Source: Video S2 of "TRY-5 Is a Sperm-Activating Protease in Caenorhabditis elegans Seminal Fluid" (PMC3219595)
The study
The authors use C. elegans mutants, fertility and mating tests, and fluorescent reporters to ask what controls sperm activation, the step by which round, immobile spermatids become crawling sperm, in males and hermaphrodites. One candidate is TRY-5, a trypsin-family protease predicted to be secreted.

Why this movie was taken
To follow TRY-5 in live animals during copulation. A male, 24 h past the L4 stage, carries TRY-5::GFP under the try-5 promoter in a try-5(tm3813) deletion background; him-5 supplies males. Its partner is a virgin adult unc-52 hermaphrodite, without the reporter. The male gonad is a tube: sperm are stored in the seminal vesicle, then pass a valve and the vas deferens on their way out. Single greyscale epifluorescence view; bright signal reports TRY-5::GFP, and worm bodies show faintly. Filming began around spicule insertion, at about 300 ms exposure. Clock printed as min:s, 0:00.0 to 1:26.1; 191 frames, so about 0.45 s apart on average. No scale bar; the worms are not labelled.

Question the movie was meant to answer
Where is TRY-5::GFP during mating, and does its location change, when and how?

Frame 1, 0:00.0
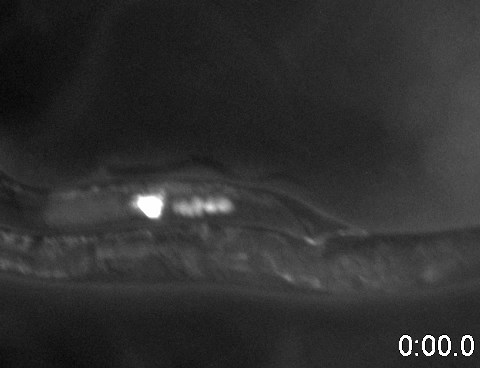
The system is a copulating pair: the male lies along the hermaphrodite with his tapering tail pressed to her, presumably at the vulva. His somatic gonad stores spermatids in the seminal vesicle and holds them behind a valve. At ejaculation they pass through the vas deferens and cloaca into her uterus. In males, sperm normally stay inactive until they are transferred, so an activator such as a secreted protease would need to be kept from them until then. Filming TRY-5::GFP tests whether the male stores this protease, when he releases it, and whether it reaches his partner. She carries no reporter, so any strong new signal in her uterus should have come from him.

At this moment TRY-5 is still held within the male. The broad, faint region farther from his tail is probably the seminal vesicle, with little TRY-5 signal. An intense, saturated mass sits at its tailward end, probably at the valve, and a separate, dimmer row of lumps lies in the vas deferens. The lumpiness suggests packets stored in gland-like cells rather than free fluid in the lumen, though cell borders are not resolved. The duct toward the tail is dark. The glint at the contact site is probably spicule or cuticle autofluorescence, and the hermaphrodite shows only faint tissue background, so I see no sign of transfer yet.

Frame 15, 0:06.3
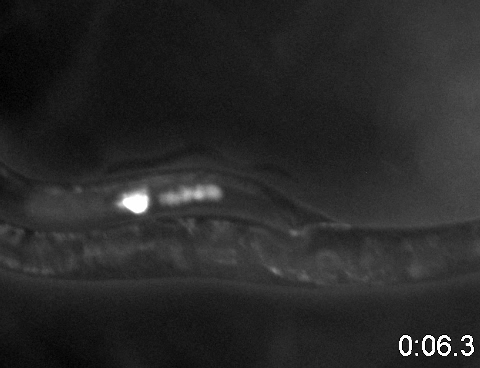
The male is still holding TRY-5 in his gonad about six seconds into the recording, so ejaculation has not visibly begun. The intense mass at the presumed valve and the lumpy row in the vas deferens keep their order, their narrow dark gap and their rough brightness. The duct from there to his tail remains dark, and his partner shows no new signal.

What changes is posture: the pair shifts together, with the tail contact carried along, and the male's body arches slightly, tilting the vas deferens row relative to the mass. The mass looks a little more pointed toward the seminal vesicle, probably because the gonad bends and its focus changes rather than because the valve opens.

That the lumps keep their spacing while the body flexes supports TRY-5 being held inside cells, since free luminal fluid would be more likely to slosh or spread. Contact with the hermaphrodite alone has therefore not triggered release. The spicules may already be in: in other males, sperm leave the seminal vesicle only about 14 s after spicule insertion (PMC1564418), so a silent wait of several seconds is expected, though this view cannot time the insertion.

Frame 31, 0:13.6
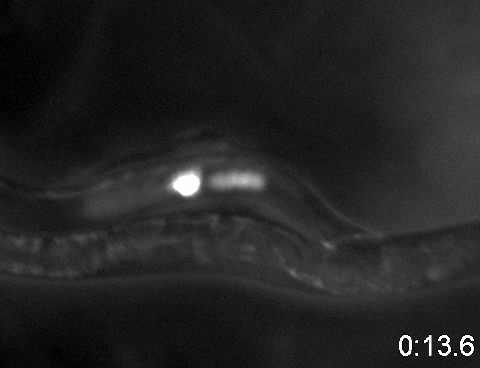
TRY-5 remains stored in the male some 14 seconds in, so this interval is continued waiting followed by a change of posture. For most of it the male holds nearly still. In the last second or two he arches more strongly over his partner, while his tail stays pressed to her. *unc-52* adults are largely paralysed, so the male's muscles probably drive this bending, perhaps as he adjusts or pushes his tail at the vulva; the spicules themselves are not resolved.

The mass at the presumed valve and the vas deferens row ride along together, still separated by a dark gap. The row now looks smoother and slightly shorter, but its ends stay put and the body outlines blur too, so tilt and defocus explain this better than packets fusing or emptying. The duct beyond stays dark and the hermaphrodite gains no signal. Even a marked body bend therefore does not squeeze TRY-5 out, which fits release under active control rather than passive leakage.

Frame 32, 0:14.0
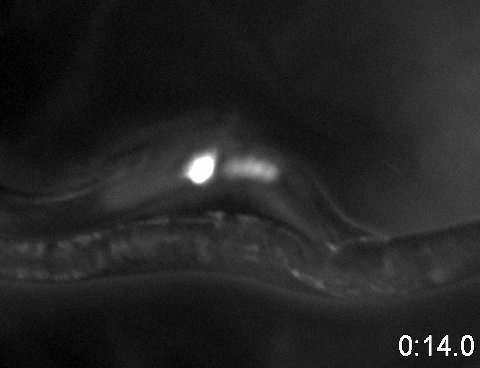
The male deepens his arch within about 0.4 s, but TRY-5 stays stored in his gonad. His tail barely shifts at the contact site, while the gonad rides upward and tailward and the gap between his belly and his partner widens. His body is therefore probably buckling against an anchored tail, as body-wall muscle contraction drives him backward. That would fit a push during spicule insertion, although the spicules are not resolved.

The vas deferens row now curves with the bend, and the mass at the presumed valve looks more oblique and angular. The dark gap between them persists, so the mass has not visibly spilled into the vas deferens. Bending and tilt probably explain the new shapes, though early contraction around the valve cannot be excluded; saturation would hide a modest loss from the mass. The duct toward the tail remains dark and the hermaphrodite gains no signal, so neither release nor transfer is evident.

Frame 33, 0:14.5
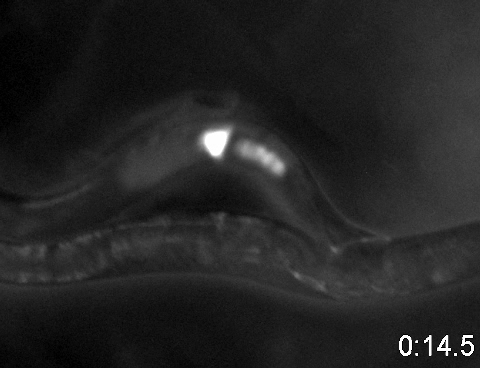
The male keeps buckling upward against his anchored tail, and TRY-5 is still stored. Over about half a second the valve region and vas deferens rise further and swing tailward while the tail contact barely moves, as expected if his body-wall muscles are still driving the push.

The vas deferens lumps are distinct again, in the same row, so their earlier smoothing was blur from motion or focus; the packets had neither fused nor emptied. That strengthens the case for TRY-5 being held in cells or their vesicles.

The mass at the presumed valve is now a wedge, with a fairly straight face toward the vas deferens. The dark gap persists beyond that face, so a closed tissue boundary probably confines the mass there. Bending could produce the wedge, though early contraction around the valve remains possible. The seminal vesicle's outline is clearer but has not visibly emptied. The duct toward the tail stays dark and the hermaphrodite gains no signal.

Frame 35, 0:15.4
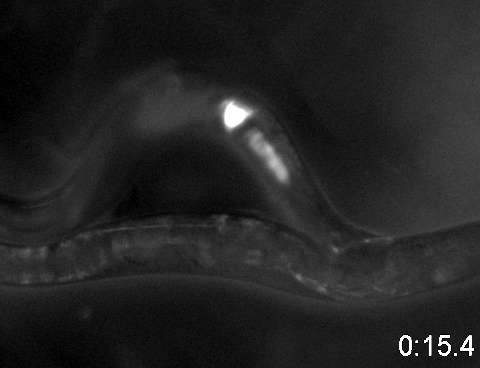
The male keeps buckling against his anchored tail, and TRY-5 is still stored. Over 0.9 s his mid-body rises into a high loop while the tail contact stays put. The hermaphrodite hardly moves, so his own body-wall muscles are probably doing the work. The vas deferens swings into a steeper line toward the tail.

The mass at the presumed valve turns with the gonad and remains a wedge, with the same flat face toward the vas deferens and the dark gap beyond it. A shape that rotates with the tissue is better explained by a fixed anatomical boundary than by the valve starting to contract, which makes that earlier possibility less likely.

The vas deferens row looks slightly longer and slimmer, probably because this stretch of gonad straightens or tilts; its lumps persist and no signal runs ahead into the duct. The seminal vesicle blurs as it lifts out of focus, so its contents cannot be judged. The hermaphrodite gains no signal, so even this extreme bend has not visibly expelled TRY-5.

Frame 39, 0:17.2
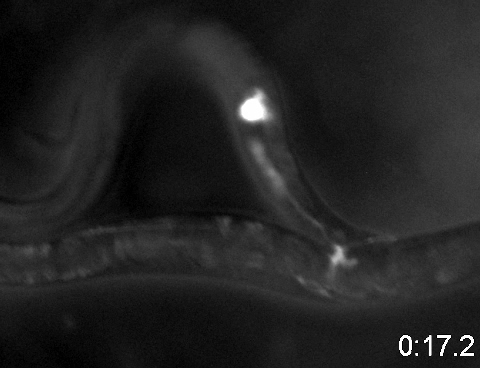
Ejaculation has begun: the male is releasing TRY-5 from his vas deferens and passing it into his partner. By 0:15.9 a thin thread of TRY-5 runs from the vas deferens row through the formerly dark duct to his tail. By 0:16.3 signal appears just inside the hermaphrodite at the contact site, then brightens and branches deeper, probably through the vulva into folds of the uterine lumen. Since she carries no reporter, this is most likely transferred protein.

The vas deferens row thins and dims as the thread forms, fitting rapid secretion from its cells into the lumen, probably by exocytosis, with contraction driving the flow. Sudden expulsion of material already in the lumen remains possible.

The mass at the presumed valve rounds up but stays saturated behind its dark gap, and the seminal vesicle swings with the bend without visibly emptying. The vas deferens therefore releases first, so TRY-5 apparently enters her ahead of the bulk of the sperm.

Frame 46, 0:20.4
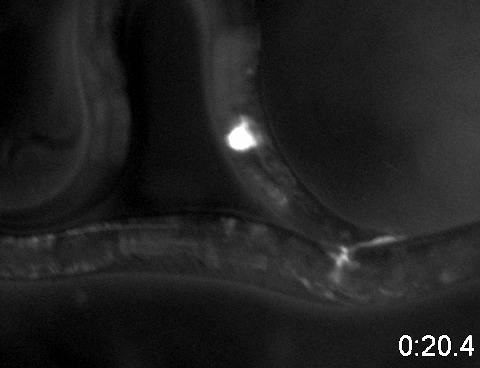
The male finishes a first pulse of TRY-5 release: his vas deferens store is largely spent. Its row fades first near the valve, leaving a weak remnant at its tailward end, and by 0:19.4 the thread in the duct has almost vanished. The nearby mass stays sharp, so defocus alone is unlikely. This order fits cells discharging into the lumen and the contents being swept tailward, though uneven secretion could look similar.

In the hermaphrodite, the branched signal inside the contact site persists and softens rather than growing, probably as TRY-5 spreads through uterine fluid. A streak between the male's tail and her surface, only faint before ejaculation, brightens from the contact outward between about 0:17.7 and 0:19.4. It follows the first transfer by one to three seconds and advances away from the vulva, so some TRY-5 fluid is probably leaking out beneath his tail. Autofluorescent cuticle and slightly sharper focus may add to it.

The presumed valve mass remains saturated and compact, and the seminal vesicle shows no visible outflow. Release of the two TRY-5 stores is therefore separable in time, with the valve apparently still holding back the sperm.

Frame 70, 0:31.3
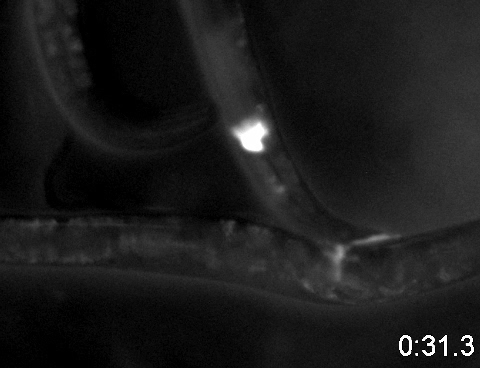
The male pauses between releasing his two TRY-5 stores: for about 11 seconds his tail stays attached, but no second pulse leaves the gonad. The duct remains dark, and the spent vas deferens keeps only a faint remnant near its tailward end, with no visible refilling. The seminal vesicle keeps its length and width, so the valve is probably still holding back the sperm.

The mass at the presumed valve changes shape, from rounded to broader by 0:25.8, then angular with a tailward lobe by 0:29.5, and it covers more of the gonad by 0:31.3. This stretch of body straightens only modestly, so secretion into the lumen or contraction around the valve is plausible, though tilt remains possible. Saturation hides any small loss.

The hermaphrodite retains signal inside the vulva without clear further spread. It looks more a single streak than branches after about 0:26.7, but focus shifts just then, so the branches need not have emptied. The streak beneath his tail persists well above its level before ejaculation, as expected of leaked TRY-5 held under the tail rather than cuticle alone. His tapered front end, probably his head, sweeps toward his own flank while the tail stays anchored.

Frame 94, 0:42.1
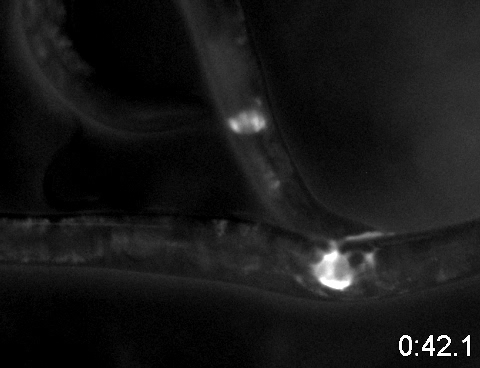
The male releases his second, larger TRY-5 store, and his seminal vesicle starts to draw in behind it. The tailward lobe at the presumed valve extends by 0:33.1, lengthens into a bolus in the vas deferens by 0:34.9 and separates from the valve by about 0:36. The earlier lobe was therefore probably the start of this release. A small fragment runs ahead down the duct from 0:34.4, perhaps remnant pushed along. The bolus nears his tail by 0:36.7, begins to enter his partner at about 0:38 and is nearly all inside her by 0:39.4. Its coherent, tapered passage suggests TRY-5 already discharged into the lumen and driven tailward by flow, probably from gonad contraction.

A lumpy band, no longer saturated, stays at the valve, so that loss is real; the band is probably TRY-5 retained in valve-region cells.

From about 0:37 to 0:42 the seminal vesicle shortens by roughly 15%, more than the tissue beside it, so sperm are probably leaving through the opened valve. In other recordings this TRY-5 release coincides with sperm movement (PMC4103683). In the hermaphrodite, the TRY-5 pool broadens and dims centrally, keeping a bright deep rim and outlining a small dark body alongside. Incoming unlabelled sperm may be displacing it, though individual cells are not resolved.

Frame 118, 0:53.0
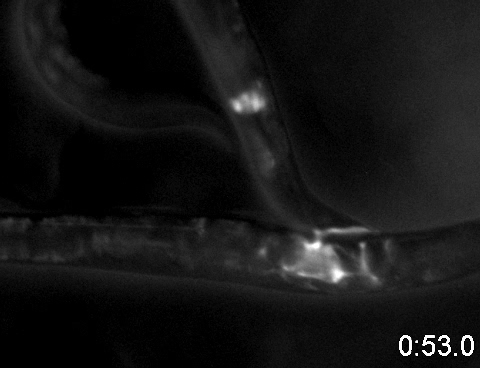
The male's seminal vesicle keeps draining while the hermaphrodite's uterus distributes the TRY-5 she received; no further TRY-5 bolus is visible. Over about 11 seconds the edge of the seminal vesicle farther from the tail moves steadily toward the valve, shortening it by about another 15%. A granule in the flank beside it comes only about half as much closer, so bending or tilt does not explain it all. Sperm are therefore probably flowing out, unlabelled, behind the TRY-5.

In her uterus the compact, saturated pool widens into a dimmer, irregular patch, and thin TRY-5 lines reach both ways along her body, outlining dark spaces. The signal in this part of her body stays nearly constant overall, so the dimming is mainly dilution and spreading rather than bleaching or loss. The pool's greyer interior expands and its bright rim breaks into corners and strands, although no new TRY-5 pulse crosses the vas deferens. That fits unlabelled sperm entering and displacing or mixing with the protease; uterine wall movement may also push fluid into clefts. Individual sperm are not resolved.

The male keeps his tail attached. His lumpy valve band persists with little change, supporting residual TRY-5 held in cells there.

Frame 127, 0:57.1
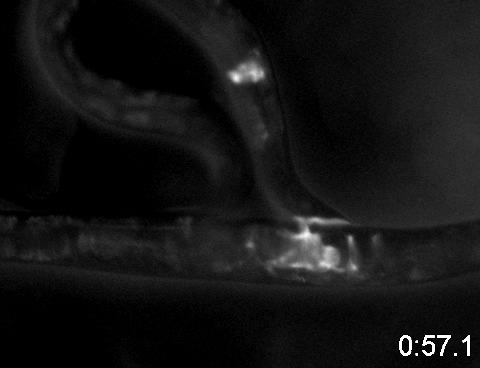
The hermaphrodite's uterus keeps redistributing TRY-5 already delivered, while the male supplies no visible new pulse. Between 0:54.4 and 0:55.3, the pool's bright deep corner gives way to a rounded lobe that bulges into the formerly dark space beside it, and the lobe is still there at 0:57.1. A pocket filling in under a second is probably driven by bulk flow, such as pressure from incoming unlabelled seminal material or local contraction of the uterus or vulva. Diffusion alone is less likely to give such a discrete, smooth-edged lobe. The lobe could also be TRY-5 fluid coating a rounded uterine content, and sperm are not resolved.

A narrow TRY-5 neck still joins the vulva to the pool, and the thin lines beyond it keep their places, so spread along her body has slowed.

The male's tail stays attached as the pair shifts together and his head end curls away from his flank. His valve band and faint vas deferens remnant persist, consistent with retained TRY-5. His seminal vesicle stays shortened but draws in little further, so sperm outflow has probably slowed.

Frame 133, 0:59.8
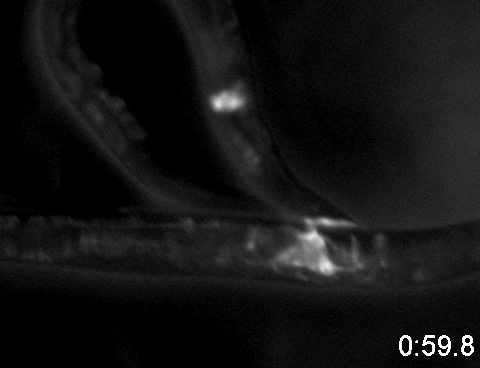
The hermaphrodite's uterus squeezes or displaces TRY-5 out of the pocket that filled a few seconds ago. The rounded lobe shrinks by 0:58.0 and is gone by 0:58.5, leaving a bright deep corner again, while a thin TRY-5 line extends from that corner along the deep side of the lumen and dark spaces reappear between the strands. The lobe was therefore probably mobile fluid rather than a coating on a fixed uterine content. Its loss as the line lengthens suggests TRY-5 being pushed into a narrow cleft, by local muscle contraction or by incoming unlabelled material, possibly sperm. Spread along her body had thus not simply slowed, as I suggested at 0:57.1. The line is fainter by 0:59.8, perhaps through dilution or defocus.

The male sends no visible new pulse: his valve band and weak vas deferens remnant ride along as his body shifts. His tail stays attached while his head end uncurls and comes to lie along her, so this movement does not visibly drive TRY-5 release.

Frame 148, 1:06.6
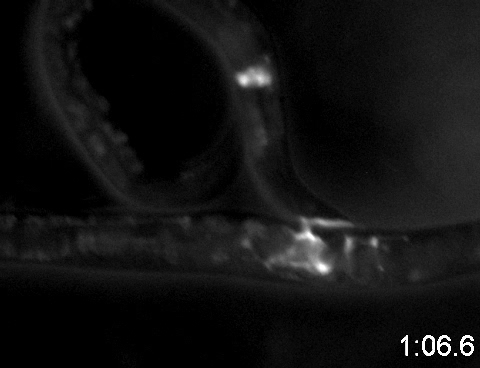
The hermaphrodite's uterus keeps rearranging the TRY-5 already delivered, while the male adds no visible pulse. The thin line along the deep side of the lumen fades and loses its link with the pool's bright corner by about 1:03.0. Over the same seconds the two crosswise strands beside the pool, present since before, shrink to bright tips near the vulval side. From about 1:04.3 they lengthen again, and a thin curved TRY-5 line joins their vulval ends, outlining a rounded dark compartment between them. The connection has thus shifted from the deep side to the vulval side. The fluid therefore probably stays in one continuous film around folds or rounded uterine contents, moved by wall contraction or incoming material, although focus changes could hide or reveal thin links. The pool's interior greys slightly while its deep corner stays bright, which fits further mixing; sperm are not resolved.

The male's valve band keeps its lumps and its place across the gonad as his body bends again and his head end curls back toward his flank. Bending therefore does not dislodge it, supporting TRY-5 retained in cells. His tail stays attached.

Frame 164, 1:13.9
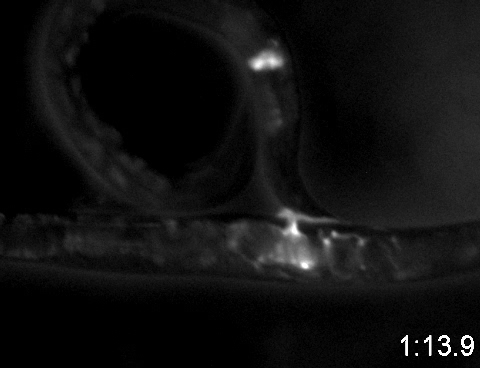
The hermaphrodite's uterus keeps spreading the TRY-5 it received into narrow clefts, with no new pulse from the male. Between 1:08.0 and 1:10.2 the line joining the two crosswise strands along the vulval side becomes distinct and beaded, and by 1:13.9 fainter strands farther along her body outline several dark compartments. The strands are therefore probably parts of one connected film, although changing focus may also reveal links. Neighbouring strands lie about half her body width apart, so the compartments are roughly egg-sized. TRY-5 fluid is probably coating embryos or deep uterine folds; single sperm would be far too small to make such outlines.

The pool's patchy interior evens out and shows fine parallel streaks by 1:12.5, perhaps from pleated walls, while its deep corner stays bright.

By 1:13.9 the TRY-5 neck at the vulva looks longer, and the male's tail edge sits slightly higher. He may be starting to pull back, but contact persists. His valve band and vas deferens remnant remain, so he retains some TRY-5.

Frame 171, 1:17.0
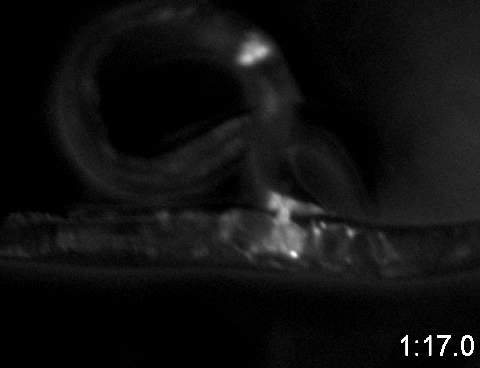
The hermaphrodite begins to lose TRY-5 back through the vulva while the male coils further with his tail still docked. From 1:14.3 a bright mass builds above the neck at his tail, and by 1:17.0 the streak beneath the tail has widened into a wedge. Over these three seconds the uterine pool loses roughly a fifth of its signal as the signal outside the vulva rises by about half. His tail is probably lifting or tilting, with TRY-5 fluid backing up into the gap beneath it.

The male releases no visible new TRY-5: the duct between the vas deferens and the tail stays dark. His vas deferens remnant briefly resolves into small lumps at 1:14.3 to 1:14.8, as expected of packets retained in cells; it then blurs along with the valve band as the body twists, so this is not clear evidence of release. Between 1:15.2 and 1:16.1 his front body swings across his tail region, closing the loop, and a rounded end, probably his head, emerges on the other side. Muscles farther forward can evidently bend freely while the tail keeps its hold.

In the hermaphrodite, the pool's streaks smooth out, while its deep corner and the cleft network keep their places.

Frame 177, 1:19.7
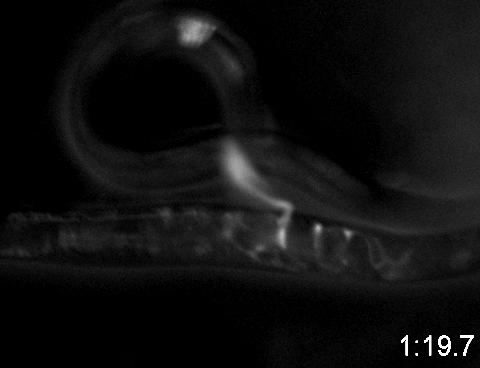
The hermaphrodite loses much of her TRY-5 pool back through the vulva as the male begins to pull away. From 1:17.5 to 1:18.8 the wedge at his tail swells while the pool shrinks to a narrow strip. His tail then lifts, and by 1:19.7 an elongated bolus at the tail trails a thin thread through the vulva to a short line in the uterus. This reciprocal change shows the backflow speeding up, perhaps driven by suction from the retreating tail or by uterine pressure. The continuous thread suggests viscous seminal fluid.

A third ejaculation is less likely: the valve band and vas deferens remnant persist, and the duct between that remnant and the tail bolus stays dark. Whether the bolus lies inside his tail or coats its outside is unresolved.

The streak under the tail is absorbed into this wedge and drawn out with it, as expected of TRY-5 fluid rather than fixed cuticle. Some TRY-5 stays in her uterine clefts, so backflow is incomplete; how many sperm she keeps cannot be judged.

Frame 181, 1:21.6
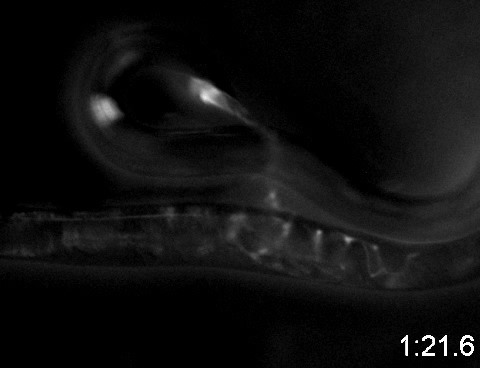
The male withdraws from his partner, ending the copulation and carrying part of the TRY-5 fluid away with his tail. His valve band and vas deferens remnant travel headward around the body loop as the tail is drawn after them. He is therefore probably crawling forward, reversing his earlier push against the vulva.

Between the two animals, the TRY-5 thread stretches, thins and fades over about two seconds, but a faint strand still reaches a small plug at the vulva at 1:21.6. Its drawing out without snapping cleanly supports viscous seminal fluid. The short strip just inside the vulva also shrinks, so some fluid was probably pulled out with it.

The tail bolus sharpens into a wedge with bright edges running toward the tail tip, fitting fluid caught in or around the cloaca, spicules or fan; autofluorescence may contribute. The valve band keeps its lumps, again arguing against a third release. The hermaphrodite's cleft network keeps its places, so she retains some TRY-5.

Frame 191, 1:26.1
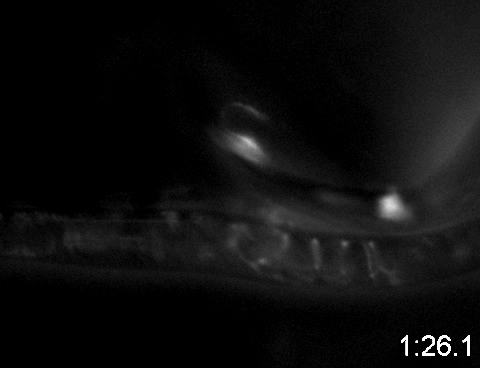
The male crawls forward off his partner, and the copulation ends with TRY-5 split between the two animals. His valve band leads around the body loop, with the vas deferens remnant and tail following, which confirms forward crawling. The band looks compact at 1:22.9 and broader again by 1:24.7, so tissue rotation or focus, not secretion, probably altered its shape and brightness. It never spills into the duct, supporting a cell-held reserve.

The TRY-5 strand no longer visibly reaches the vulva by 1:22.5. It stays stretched between his tail and his own flank until about 1:24.7. Its link with the tail fades by 1:25.2, and it then shortens and curls beside the tail. A strand that bends and recoils fits viscous, partly elastic seminal fluid better than a rigid, autofluorescent spicule. The tail bolus follows the tail's turn, so it is trapped in or on it.

The hermaphrodite keeps TRY-5 around the former pool and in her uterine clefts; late blurring is mostly defocus. TRY-5 has thus moved from male gonad to uterus in two pulses, but this movie cannot show whether it activated sperm.

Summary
The male stores TRY-5 in his gonad and releases it during copulation. For the first 15 s he keeps it in two places, a saturated mass at the presumed valve and a lumpy vas deferens row, even while he buckles against his docked tail. At 0:15.9 a thread of TRY-5 runs from the vas deferens to his tail, and by 0:16.3 signal appears inside the hermaphrodite. The row is largely spent by about 0:20, and some fluid probably leaks beneath his tail. After a pause, the valve store leaves as a bolus (0:33.1 to 0:36.7) and enters her from about 0:38. A lumpy valve band stays behind, probably TRY-5 held in cells. As the bolus passes, his seminal vesicle begins to shorten, by nearly 30% between 0:36 and 0:51, more than the tissue beside it. Unlabelled sperm are therefore probably following, though single cells are never resolved.

From 0:40 to about 1:13, flow in her uterus dilutes the pool and drives TRY-5 into clefts around dark, roughly egg-sized contents, with little net loss of signal. Backflow through the vulva starts at about 1:14. As the male withdraws (1:17.5 to 1:26.1), much of the pool comes back out and clings to his tail, while some TRY-5 stays in her clefts.

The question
TRY-5::GFP begins in the male's valve region and vas deferens and moves into the hermaphrodite's uterus in two pulses, the vas deferens store first (0:15.9 to 0:20.4) and the valve store second (0:33.1 to 0:39.4). The movie answers the location and timing clearly for this pair. Compare 0:15.4, with both stores full and no signal in her, with 0:42.1, when a bright pool lies inside her vulva. Because she carries no reporter, the TRY-5::GFP must be his. How it moves is only partly answered: rapid passage along the duct fits secretion plus bulk flow, but exocytosis and contraction are inferred. Other work places TRY-5 in secretory vesicles of these cells before ejaculation (PMC3219610). Sperm activation and protease activity are not shown.

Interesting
1. *Staged release.* The vas deferens discharges about 17 s before the valve region, and the seminal vesicle shortens only from the second pulse on, so TRY-5 may prime the duct or uterus before most sperm arrive. Other recordings also pair the second release with sperm movement (PMC4103683). The order is clear here, but the purpose is a guess. Test: film many matings with dye-labelled sperm, and calcium reporters in each gonad region.

2. *Retained valve band.* After the bolus leaves, lumpy signal persists to the end despite strong bending. It may be a reserve for later matings, or protein that failed to discharge. I am fairly sure it is retained, but unsure why. Test: remate males at intervals, measure refilling with and without photobleaching, and use membrane markers to place the signal in cells or lumen.

3. *Backflow and cleft films.* Viscous fluid starts leaving the uterus before the male's tail lifts away, then goes with it, while thin TRY-5 films remain around rounded uterine contents. Backflow is well supported; spaces about half her body width across suggest embryos, with moderate confidence. It could limit the dose reaching sperm. Test: quantify retained signal against sperm number and activation, and repeat with hermaphrodites lacking embryos.

